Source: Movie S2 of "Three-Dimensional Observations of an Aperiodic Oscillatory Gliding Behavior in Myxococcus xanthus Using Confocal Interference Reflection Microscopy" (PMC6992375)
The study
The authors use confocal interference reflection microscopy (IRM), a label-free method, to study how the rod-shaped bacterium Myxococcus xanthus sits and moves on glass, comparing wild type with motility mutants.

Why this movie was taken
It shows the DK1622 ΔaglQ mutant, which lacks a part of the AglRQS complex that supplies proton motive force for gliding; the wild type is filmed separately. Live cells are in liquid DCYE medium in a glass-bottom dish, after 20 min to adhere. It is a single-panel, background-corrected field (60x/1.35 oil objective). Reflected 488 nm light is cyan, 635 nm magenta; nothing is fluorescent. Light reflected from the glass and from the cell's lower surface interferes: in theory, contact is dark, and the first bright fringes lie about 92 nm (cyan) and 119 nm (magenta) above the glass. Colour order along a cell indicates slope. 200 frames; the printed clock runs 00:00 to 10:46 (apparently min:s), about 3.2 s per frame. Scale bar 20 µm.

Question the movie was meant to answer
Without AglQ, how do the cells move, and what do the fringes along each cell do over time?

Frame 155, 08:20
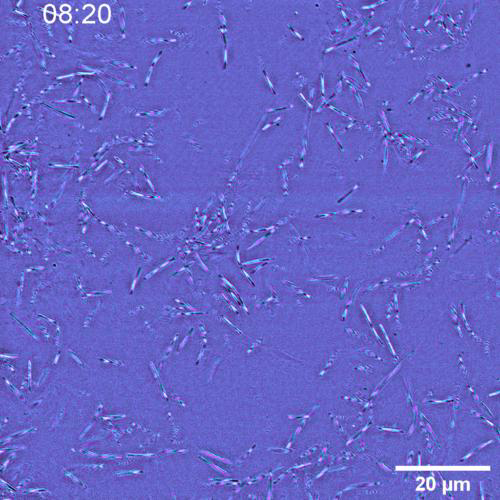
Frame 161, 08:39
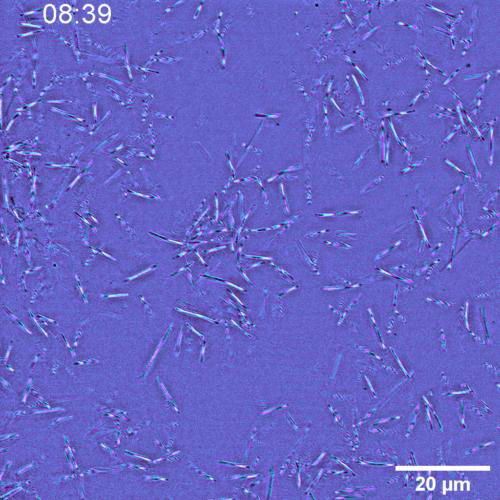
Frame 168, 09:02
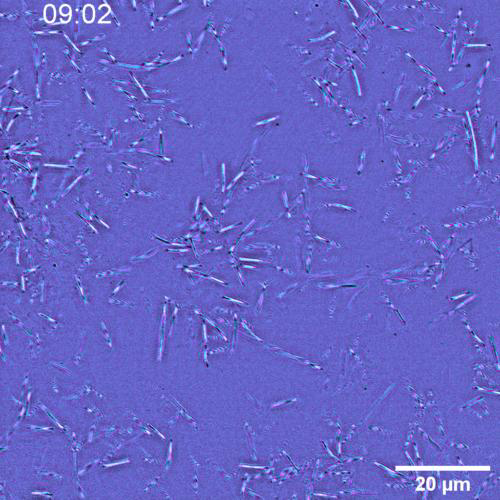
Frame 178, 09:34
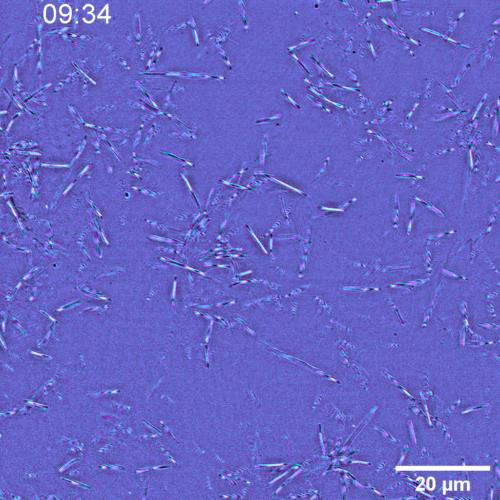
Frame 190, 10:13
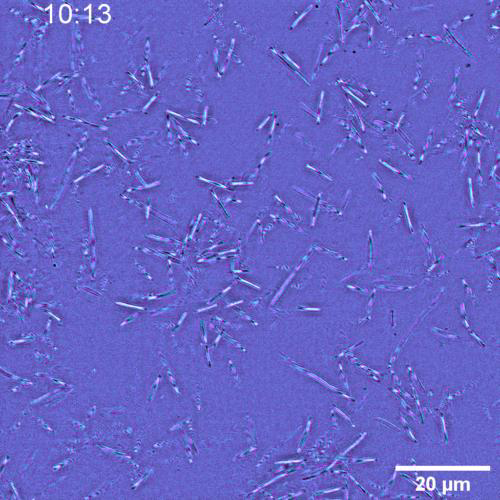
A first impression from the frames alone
Level rods seem to switch contrast between bright and dark along nearly their whole length within seconds, one while advancing. Seen: a level rod that is bright at 08:16 is replaced at 08:20 by a mostly dark rod with nearly the same place and orientation. A second rod looks dark at 09:31, bright at 09:34 and dark again at 09:47, while its position shifts by roughly 5 µm close to its own axis. Established: one bright-to-dark step means a height change of about a quarter wavelength in the medium, on the order of 100 nm, and uniform contrast means little tilt. Inference: the whole body can rise or sink nearly parallel to the glass, a motion distinct from the pole-hinged tilting that dominates the notes, and could be alternating between close contact and a stand-off while being pulled. If real, a run may include intermittent close contact without AglQ. Identity across 3 s gaps is uncertain.

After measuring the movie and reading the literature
Nearly level bacterial rods flip bright to dark
Two tracked crawling Myxococcus rods, and some others with and without the gliding protein AglQ, switch between bright and dark along most of their length within about three seconds, most simply because the body moves by about 100 nanometres, but this movie cannot tell whether dark means touching the glass or standing further off.

The test that would decide the biology, whether a dark rod touches the glass or stands at the next dark fringe, came out unusable, and what drives the motion cannot be tested here. What remains is the flip itself.

Two of the two named rods do flip. One of about 6 um is bright at frame 154 and dark at 155 at both wavelengths; a longer one is bright, dark, bright over 176-178 and dark again in about its front half at 182. Both can be followed through neighbouring frames, their fronts advancing about 0.3-2 um each time. Fixed marks and the background do not flip, and other bright rods persist, so focus and gain are excluded. The third suggested rod is plausible only.

An automatic search finds a bright partner in an adjacent frame for 30 of 494 comparisons, where 8.6 are expected by chance, and for 32 of 1438 against 7.8 in wild type. My eye, not blinded, accepts only about 8 of 27 and 5 of 29 of these as one clear rod. So flips occur with and without AglQ, but rates cannot be compared, and the pilus mutants have no settled rods.

The simplest cause is a shift of about 100 nm, nearly even along the body. The rods are not wholly level: in both, the leading end is in the opposite fringe. Darkness at both colours does not show contact, since about 205 nm also gives it.

I first thought that colour order favoured a raised dark body. It was positive in the two tracked rods, but over all flip cases it is not significant in either strain, and it fails to show the expected order in multi-fringe ends, where it should. Height fits also split between frames. Only the further fringe of the first rod at 156 and the later fading of the second lean towards a stand-off. I leave it near even: stand-off 0.45, contact 0.35.

The source paper, opened in full where it treats these strains, already reports aperiodic changes of 90-180 nm in wild type and this mutant, and draws a body raised behind a low leading pole. Its figures do not show one-frame flips, and its correction figures give no reason to think processing makes them. These flips are best read as an instance of its main result. Uncompressed frames, a third wavelength and tens of frames per second would be needed for more.

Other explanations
1. Contact alternating with about 100 nm stand-off (reader). Untested; fits favour it in 155, 156 and 181; ridge-depth numbers have no contact calibration. About 0.35.
2. Two rods exchanging places. Against: continuous leading end over 8-10 frames, no second candidate in crops. About 0.05 for the two rods; among automatic matches the lag null predicts about a quarter to 30 % by chance.
3. Focus or gain change. Against: fixed marks and other rods. Below 0.03.
4. The 30-pixel background division. Fig S6 shows that it raises contrast but, for the authors' cell, leaves peak positions unchanged. Unlikely on the axis, below 0.03; it can make dark flanks and false automatic hits.
5. Reflection from the upper cell surface, roll, or high-aperture effects changing contrast without equal lift. Not testable here; about 0.1 as main cause and it limits all nanometre values.
6. Height change while the lines are scanned. A rod spans about 20-40 of 500 lines, roughly 0.1-0.25 s, so near-snapshot; the number of oscillations between frames is unknown.

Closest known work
PMC6992375 (source, opened): same movie and same kind of height change of about 90-180 nm, with and without AglQ. What is left: explicit one-frame flips of almost the whole body, with the leading end opposite, in 2 tracked rods. PMC4731782 (passages opened): single pilus-driven M. xanthus on polystyrene in methylcellulose, including vertical tethering; no nanometre height. PMC5491521 (passages opened): bacteria on glass held by tethers that detach and re-attach with confined Brownian motion; supports passive bobbing, but cocci and motion parallel to the surface were measured. Tchoufag et al. (about 100 nm basal undulation) known only through the source's citation. Searches gave no closer paper.

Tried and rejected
Colour order as proof of stand-off: withdrawn, since it failed on multi-fringe ends (222 and 119 ends) and was not significant across flip cases. Peak centroids were noisy. Two-colour height fits split by frame. Focus or gain flip rejected; rod swap unlikely for the two rods. Two scripts did not finish and were replaced (23, 43). Strain comparison of rates or dwell not made: dark detections 35 per frame in wild type, 11 here, about 2 where there are almost no cells.

